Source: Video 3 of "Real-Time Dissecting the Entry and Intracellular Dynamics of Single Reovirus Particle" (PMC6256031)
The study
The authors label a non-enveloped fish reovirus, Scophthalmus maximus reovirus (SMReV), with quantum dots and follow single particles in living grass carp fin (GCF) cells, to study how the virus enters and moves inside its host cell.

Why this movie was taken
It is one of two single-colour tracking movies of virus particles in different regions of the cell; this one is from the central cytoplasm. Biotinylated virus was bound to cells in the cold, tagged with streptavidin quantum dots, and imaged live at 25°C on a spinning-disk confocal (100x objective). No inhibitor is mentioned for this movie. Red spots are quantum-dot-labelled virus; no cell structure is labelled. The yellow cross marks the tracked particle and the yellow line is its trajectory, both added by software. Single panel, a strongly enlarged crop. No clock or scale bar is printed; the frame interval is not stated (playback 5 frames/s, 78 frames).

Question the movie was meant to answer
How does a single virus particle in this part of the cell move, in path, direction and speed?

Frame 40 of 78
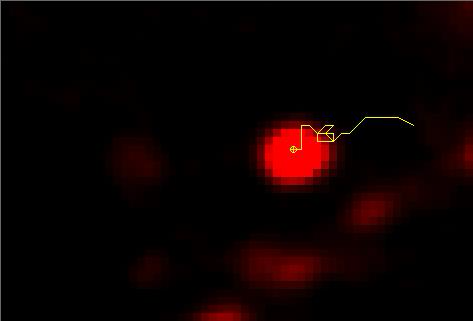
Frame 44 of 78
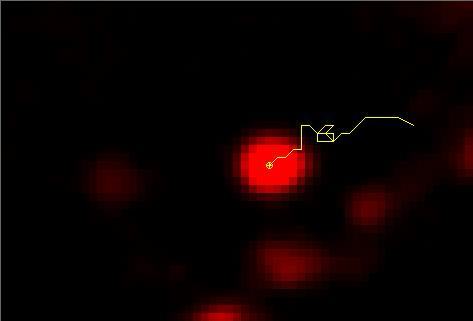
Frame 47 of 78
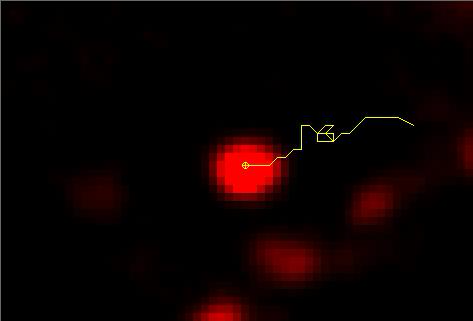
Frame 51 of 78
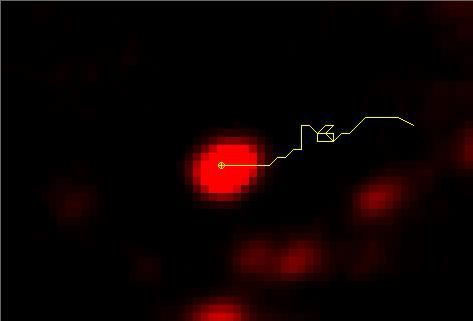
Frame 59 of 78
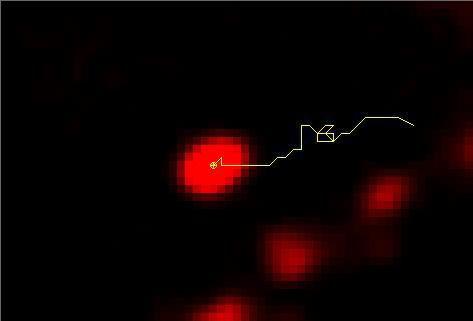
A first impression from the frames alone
The virus's final bend appears to bring it onto the path taken by the leading cargo about 25-30 frames earlier. Seen: the leading spot passes through this region at about frames 42-51 on a slanted course. In its last run (about frames 71-78) the virus turns to the same side and appears to pass through nearly the same places, within about one to two camera pixels by eye. The leading spot arrives from further off to one side, so the two paths seem to merge and not to be the same throughout. The notes treated the bend and the leading spot separately, and used their different timing to doubt a shared filament. Established: different vesicles can use one microtubule or bundle at different times and speeds. Inference: the two cargoes may share a track without moving together, and the bend may be the virus joining or following that fixed track. Successive use of one path would also weaken the idea of a filament bending with the virus.

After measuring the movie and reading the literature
Virus follows path a leading particle took earlier
In one movie, one tracked virus ends its run within about a tenth of a micrometre of a short path (about half a micrometre) that a fainter labelled particle took 9-10 s earlier, which fits two cargoes using one track or narrow corridor in turn but does not prove it, because no filament is labelled and the cell drifts by more than the gap.

This is one pair of particles in one movie, and no filament is labelled, so a shared filament cannot be tested here. What can be tested is whether the two paths coincide.

A bright quantum-dot spot, the tracked virus, crosses the field from right to left. A much fainter spot ahead of it leaves about 20 frames before the end. I reduced the movie to camera pixels, masked the overlay and fitted both. The faint spot is well above background at frames 36-52, and injected spots were located to 0.06-0.26 pixel. It starts 2.5 pixels to one side of the virus's later path, approaches steeply, then runs within 0.44 pixel of it at frames 45-51. The virus covers that stretch 27-31 frames later, about 9-10 s on the Figure 5D axis. Headings become alike, 29 then 26 degrees for the leader and 22 for the virus. Their steps do not coincide.

Several measurements weaken this. The shared stretch is about half a micrometre. The cell margin shifts by about 2 pixels over the delay; after registration the leader stays 0.4-0.8 pixel (0.05-0.09 micrometre) to one side, more than the localisation error, and only 4 of 13 frames lie within 0.6 pixel. With two single-spot references none do. Without extrapolation, running alongside beats a straight crossing under four of six corrections, but barely in raw data and not with the edge spot. The 2-5% chance figure is post hoc. The virus also begins to turn about 7 pixels before the paths meet, so the bend is not shown to be the act of joining.

The best reading, about even odds, is that the two cargoes used one track or tight bundle in turn. The gap is within the distance vesicle cargo can sit from a microtubule axis. Neighbouring filaments or an inward corridor are nearly as good. In the peripheral movie, a virus comes close to a faint leader's earlier path and then leaves it, which favours a corridor.

The paper plots only the tracked virus in Figure 5 and shows one virus on a labelled microtubule in Figure 6B; Figures 2, 7 and 8 do not bear on it, and the text I read does not mention the leader. Shared, merging highways are already mapped with many cargoes. What remains is one suggestive example with fish reovirus. Labelled microtubules, a fixed reference and more pairs would decide it.

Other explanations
(1) Neighbouring parallel filaments or a common inward corridor: ~35%. For: a 0.05-0.09 µm parallel gap after registration, unresolvable by confocal; Video 2 particles run close and then part. Against: the leader turns from 42° to 29° as it arrives, converging on the virus heading. (2) Chance shallow crossing: ~12%. For: with no correction or the edge spot, a straight crossing fits about as well (AIC gain 3 and 0.2); the stretch is ~0.5 µm. Against: four other corrections prefer running alongside (gain 17-30); random shifts give 0.02-0.05, post hoc. (3) Overlay, display or localisation artefact: ~1-2%. No repeated frames, overlay masked, injection test good. (4) Both carried by cell drift or flow: ~1-2%. Drift is up-right, against the runs, and steps are not synchronous.

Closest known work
Nearest, opened in passages: PMC10645962, where very many unlabelled cargoes reconstruct cytoskeletal highways, including parallel highways that merge and cargos moving in trains; same principle, far stronger evidence, different cargo and cell. What is left as new is only one possible example with labelled fish reovirus. PMC5482975, opened in passages: vesicles pass, pause, switch or reverse at imaged microtubule intersections; filaments are imaged, no paired virus paths. PMC6362069, opened by keyword search only, no match: quantum-dot coronavirus moving on microtubules. PMC2749942, not opened, abstract only: some motors prefer a subset of microtubules.

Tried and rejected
Co-movement: zero-lag step correlation -0.29, no clear lag. Brightness as height: undecisive. Single-spot drift references: disagree by up to 2.4 px, and the bottom and edge spots are cut by the frame; replaced by band registration, which left a 0.4-0.8 px gap. Bend as junction: bend starts too early. My first crossing test used extrapolated virus positions for frames 52-54; repeated without them, the raw advantage fell from AIC 19 to 3. Video 2 as a repeat: paths part again.

